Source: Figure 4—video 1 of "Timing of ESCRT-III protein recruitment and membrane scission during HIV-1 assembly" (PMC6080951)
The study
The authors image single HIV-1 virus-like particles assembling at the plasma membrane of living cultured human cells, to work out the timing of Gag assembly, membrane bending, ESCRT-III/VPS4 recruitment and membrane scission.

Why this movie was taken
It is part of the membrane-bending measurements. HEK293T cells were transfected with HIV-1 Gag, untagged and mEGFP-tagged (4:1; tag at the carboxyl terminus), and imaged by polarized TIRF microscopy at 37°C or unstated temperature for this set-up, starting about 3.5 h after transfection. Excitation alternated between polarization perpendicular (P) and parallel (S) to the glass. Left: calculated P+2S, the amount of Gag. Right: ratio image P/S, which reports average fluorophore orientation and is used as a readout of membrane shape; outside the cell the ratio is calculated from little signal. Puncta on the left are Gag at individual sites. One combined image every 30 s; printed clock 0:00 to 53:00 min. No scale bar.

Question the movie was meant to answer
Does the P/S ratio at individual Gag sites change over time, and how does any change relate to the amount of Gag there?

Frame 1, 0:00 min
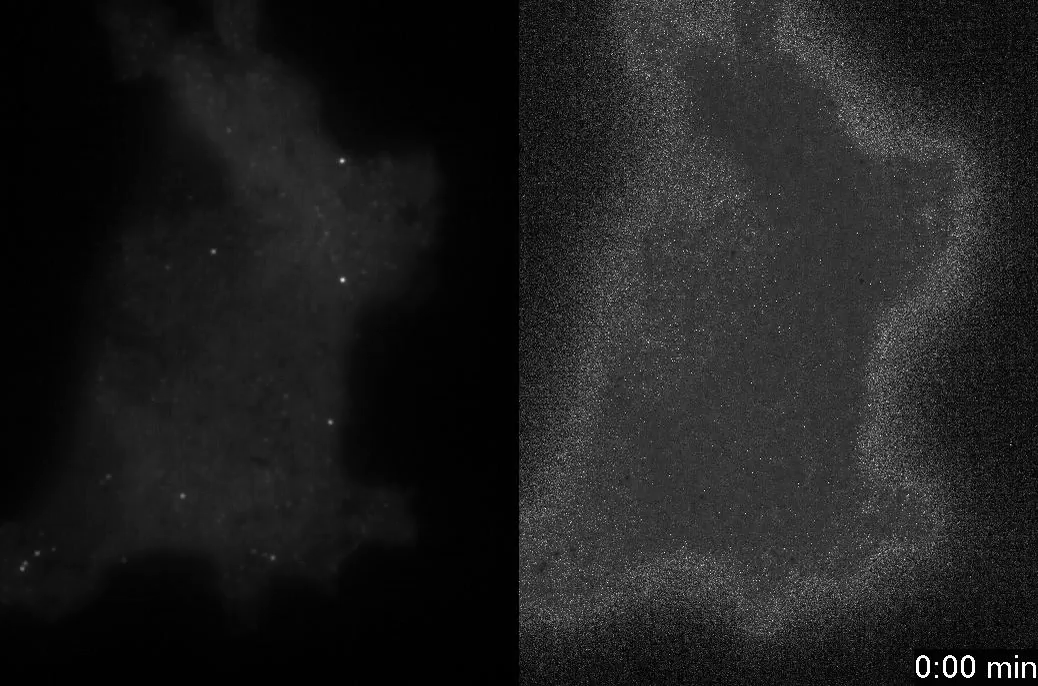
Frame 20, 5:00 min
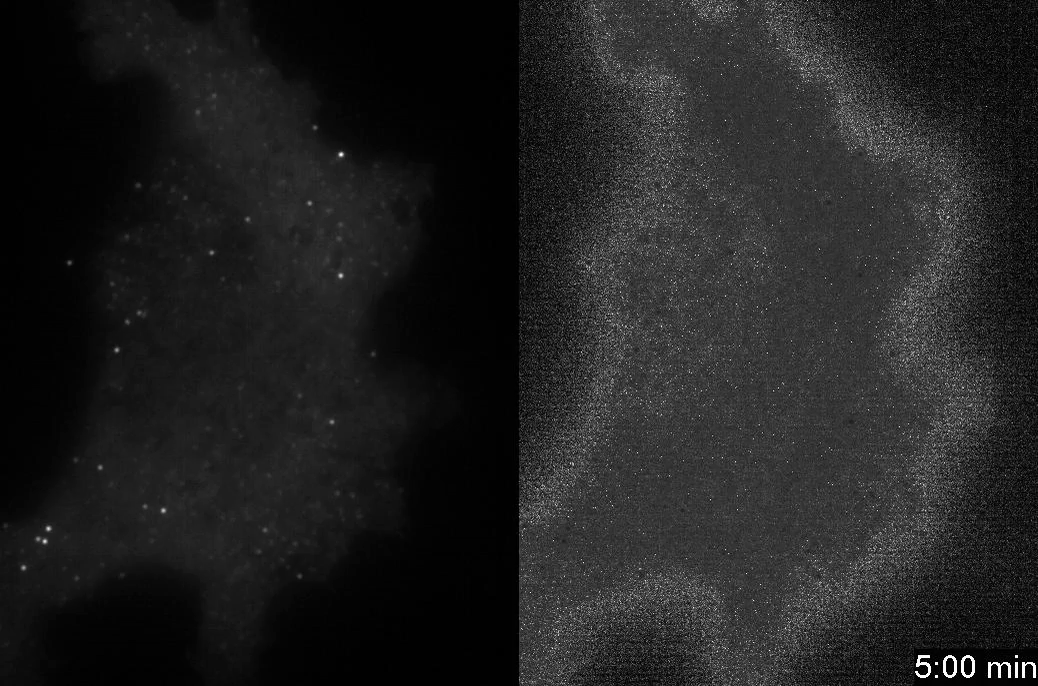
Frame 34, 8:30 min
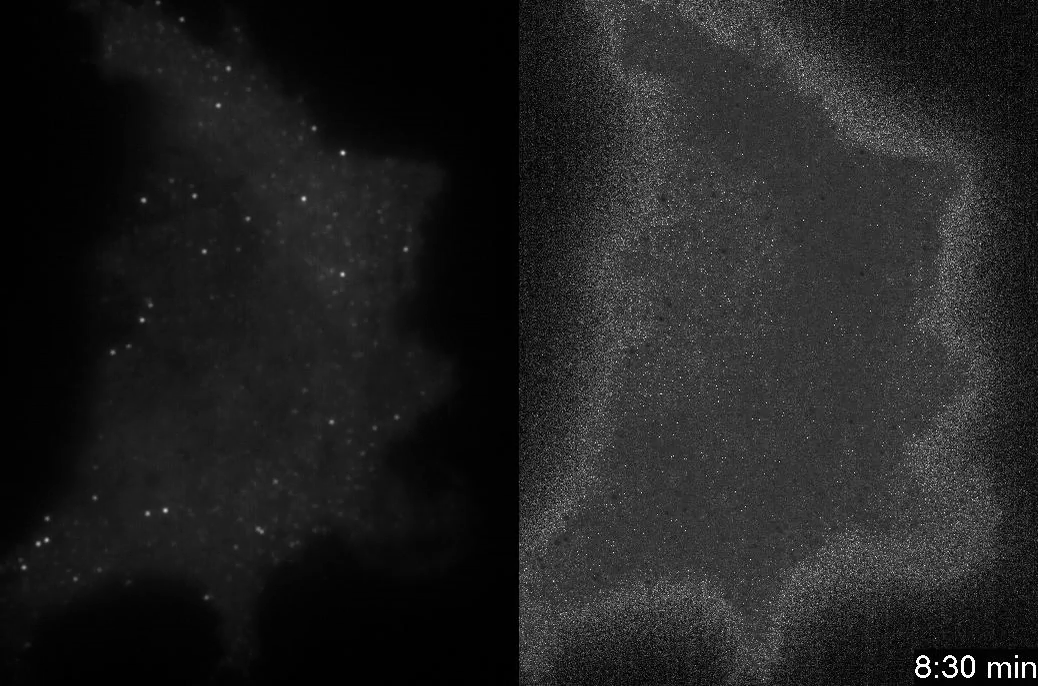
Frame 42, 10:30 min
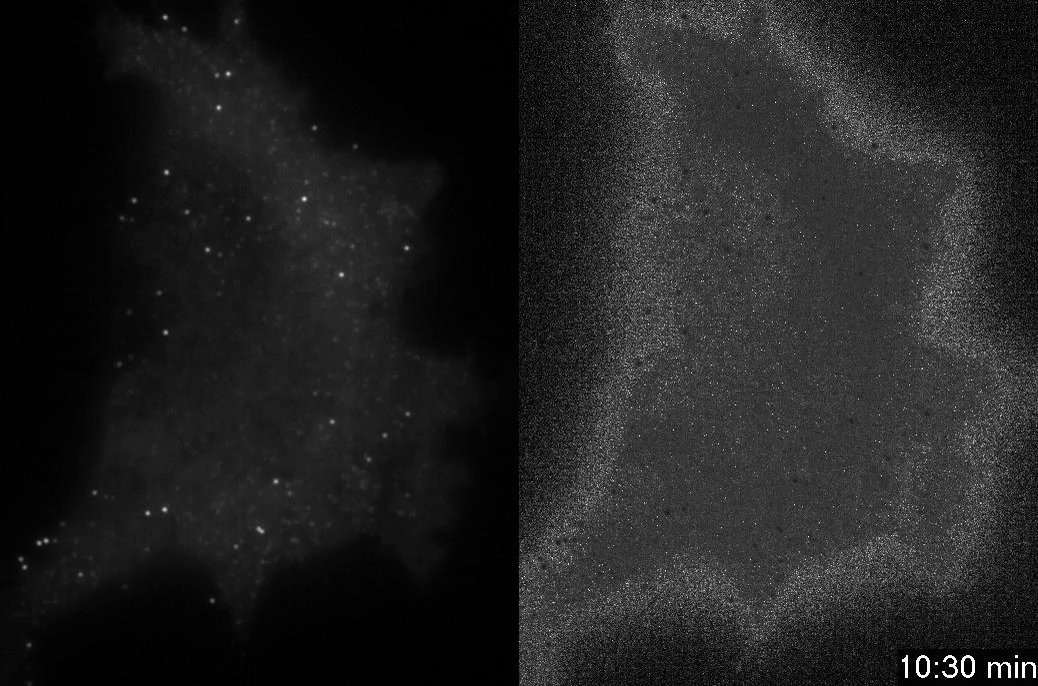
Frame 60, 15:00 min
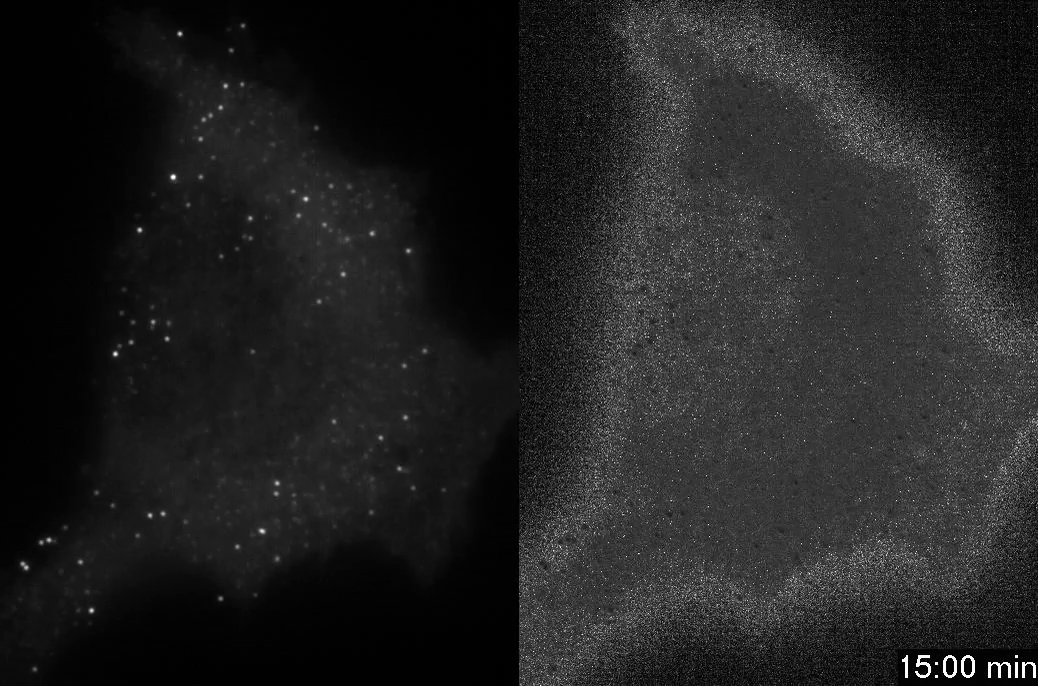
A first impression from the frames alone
P/S falls as signal rises across several structures, not only at budding sites. The ratio is highest in the weak-signal rim, raised and noisy over the Gag-poor oval, lower and smoother over the Gag-richer upper extension and right side, and lowest at bright puncta (clear at 28:00 to 53:00). Dark ground far outside the cell breaks the trend. Tag orientation on curved membrane would lower P/S at puncta, but a residual P-weighted background, scattered light, or upward bias of a ratio of small numbers would also make P/S follow local intensity. This matters because the main result is P/S falling in step with Gag amount, which such an effect could partly mimic. A biological alternative is that the oval holds a different mix of cytosolic and membrane-bound Gag, with different dipole order.

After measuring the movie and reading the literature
Noise inflates dim-area signal; budding drop survives
In this one cell making HIV-1-like particles, the membrane-shape signal outside the particles mostly follows local brightness, as expected if ratios of very noisy images were averaged, while the drop at the particles themselves is larger than brightness explained in any model that fitted.

First, what could not be done: no raw P and S images and no unoriented-dye movie are available, so the direct tests of cause were not run. The cause below is inferred.

HIV-1 Gag gathers at the inner face of the cell membrane and bends it. The authors read the bending from P/S, which falls as tagged Gag tilts away from its flat-membrane orientation. The first reader noticed that P/S also falls in brighter areas without buds.

That is seen in this one cell. In 107 of 107 images the punctum-free ratio is low in the dark ground, highest at the dim rim, and falls towards the brightest membrane; pixel scatter follows a similar hump. The oval is above the upper and right regions, but at equal brightness it differs from the rest of the cell by only about one gray level, within two in 95 of 107 images. Small regional offsets of up to about three gray remain. Places that brightened tended to fall in ratio. The surroundings of the one particle in Figure 4-video 2 behave the same way, but this may be the same cell.

The Methods suggest a cause: ten short P and S exposures were divided pair by pair and the ratios averaged. With few photons in S, such an average reads high. A fitted simulation with one fixed ratio reproduced the dark ground, rim and fall within a few gray. Against it, a simple background curve fits the brighter part better (RMS 0.88 against 1.37-2.08), and a small background added to the noise improves the scatter. Background without noise fails over the full range. So noise appears necessary, and a small background or a slight real decline stays open.

The budding signal survives. Dim puncta lie below equally bright flat membrane in 107 of 107 images, and 103 of 104 bright sites in the last image lie below their own ring. Bright cores average 38-39 gray; models that fit predict 47-55, and one that fits worse 43. Roughly a fifth to a half of the apparent drop could be mimicked; the rest needs another cause, which the authors take to be bending and I did not test.

The baseline is the weak point: rings around bright puncta run from 55 to 73 gray. Published traces are loosely consistent, with exceptions. I found no discussion of this in the passages read. False ratios in dim regions are known from biosensor imaging. This is an ordinary technical effect: a caution about the size, not the existence, of the drop.

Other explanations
1. Residual P-weighted background or scatter as main cause: about 15%. For: a + b/L fits best for L>=10 (RMS 0.88); a small background improves the SD fit. Against: alone it extrapolates to 117 gray at L 5 and 223 at L 2, where the data are 65-71 and 24-41; a noise-free model misses by at least 7.8 gray for L>3. As a minor contributor alongside noise: about 50%.
2. Oval has different dipole order or cytosolic share, as main cause of its raised ratio: about 3%. For: a +1.07 gray matched excess. Against: that is small beside the range it would have to explain, and R tracks L at fixed places.
3. The whole punctum drop is an intensity artefact: about 3%. Against: below matched flat membrane in 107 of 107 images; 38 gray against 43-55 predicted. The matching compares peaked spots with flat areas, so neighbouring-pixel blur and codec effects are not fully removed.
4. Real decline of diffuse P/S with Gag density (sub-resolution curved clusters), a few gray: 30-40%, untested.
5. Drift, P-S shift, codec, display scaling: can change values; relief is sporadic. The hump is in all 107 images.

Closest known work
Nearest: PMC8418531 (opened by passages; Front Cell Dev Biol 2021). Dividing background-subtracted noisy signals gives false ratios at dim cell edges, about 5% there, with a uniform-ratio ground truth. Same: artefact class and the dim rim. Differs: FRET biosensors; no P/S, budding, or averaged per-exposure ratios in the passages returned. Left as new here: only its application and estimated size in this P/S movie.
PMC6663088 (opened by passages): P-TIRF; P and S divided, multiple ratio images sometimes averaged to reduce noise; no bias discussion in the returned passages.
PMC8631473 (opened by passages): polarized TIRF of fusion pores; not this bias.
PMC7439791, PMC7474690 and PMC8260224: search abstracts only.
Anantharam 2010 and Johnson 2014: searched for, not found, not opened.

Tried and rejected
- P-against-S intercept from the panels: not usable, since rebuilt P and S inherit the ratio bias.
- Pure additive background: rejected as sole cause over the full range, though best for L>=10.
- Unmatched oval-minus-rest: -0.18 gray on average, positive in 37 of 107 images. It goes against a simple "oval is highest" statement when the dim rim is in the comparison; the oval is raised against the upper and right regions only.
- Absolute P/S: a zero-offset scale of 30 gray per unit puts bright puncta at about 1.27, below the published 1.49 for this tag, so a display offset is likely.
- Incremental punctum ratio (1.14-1.21 or 1.32-1.40 by scale): scale-dependent, not used.
- The published lead of 0.16: not reproduced.
- Checks failed or returned nothing and were redone.

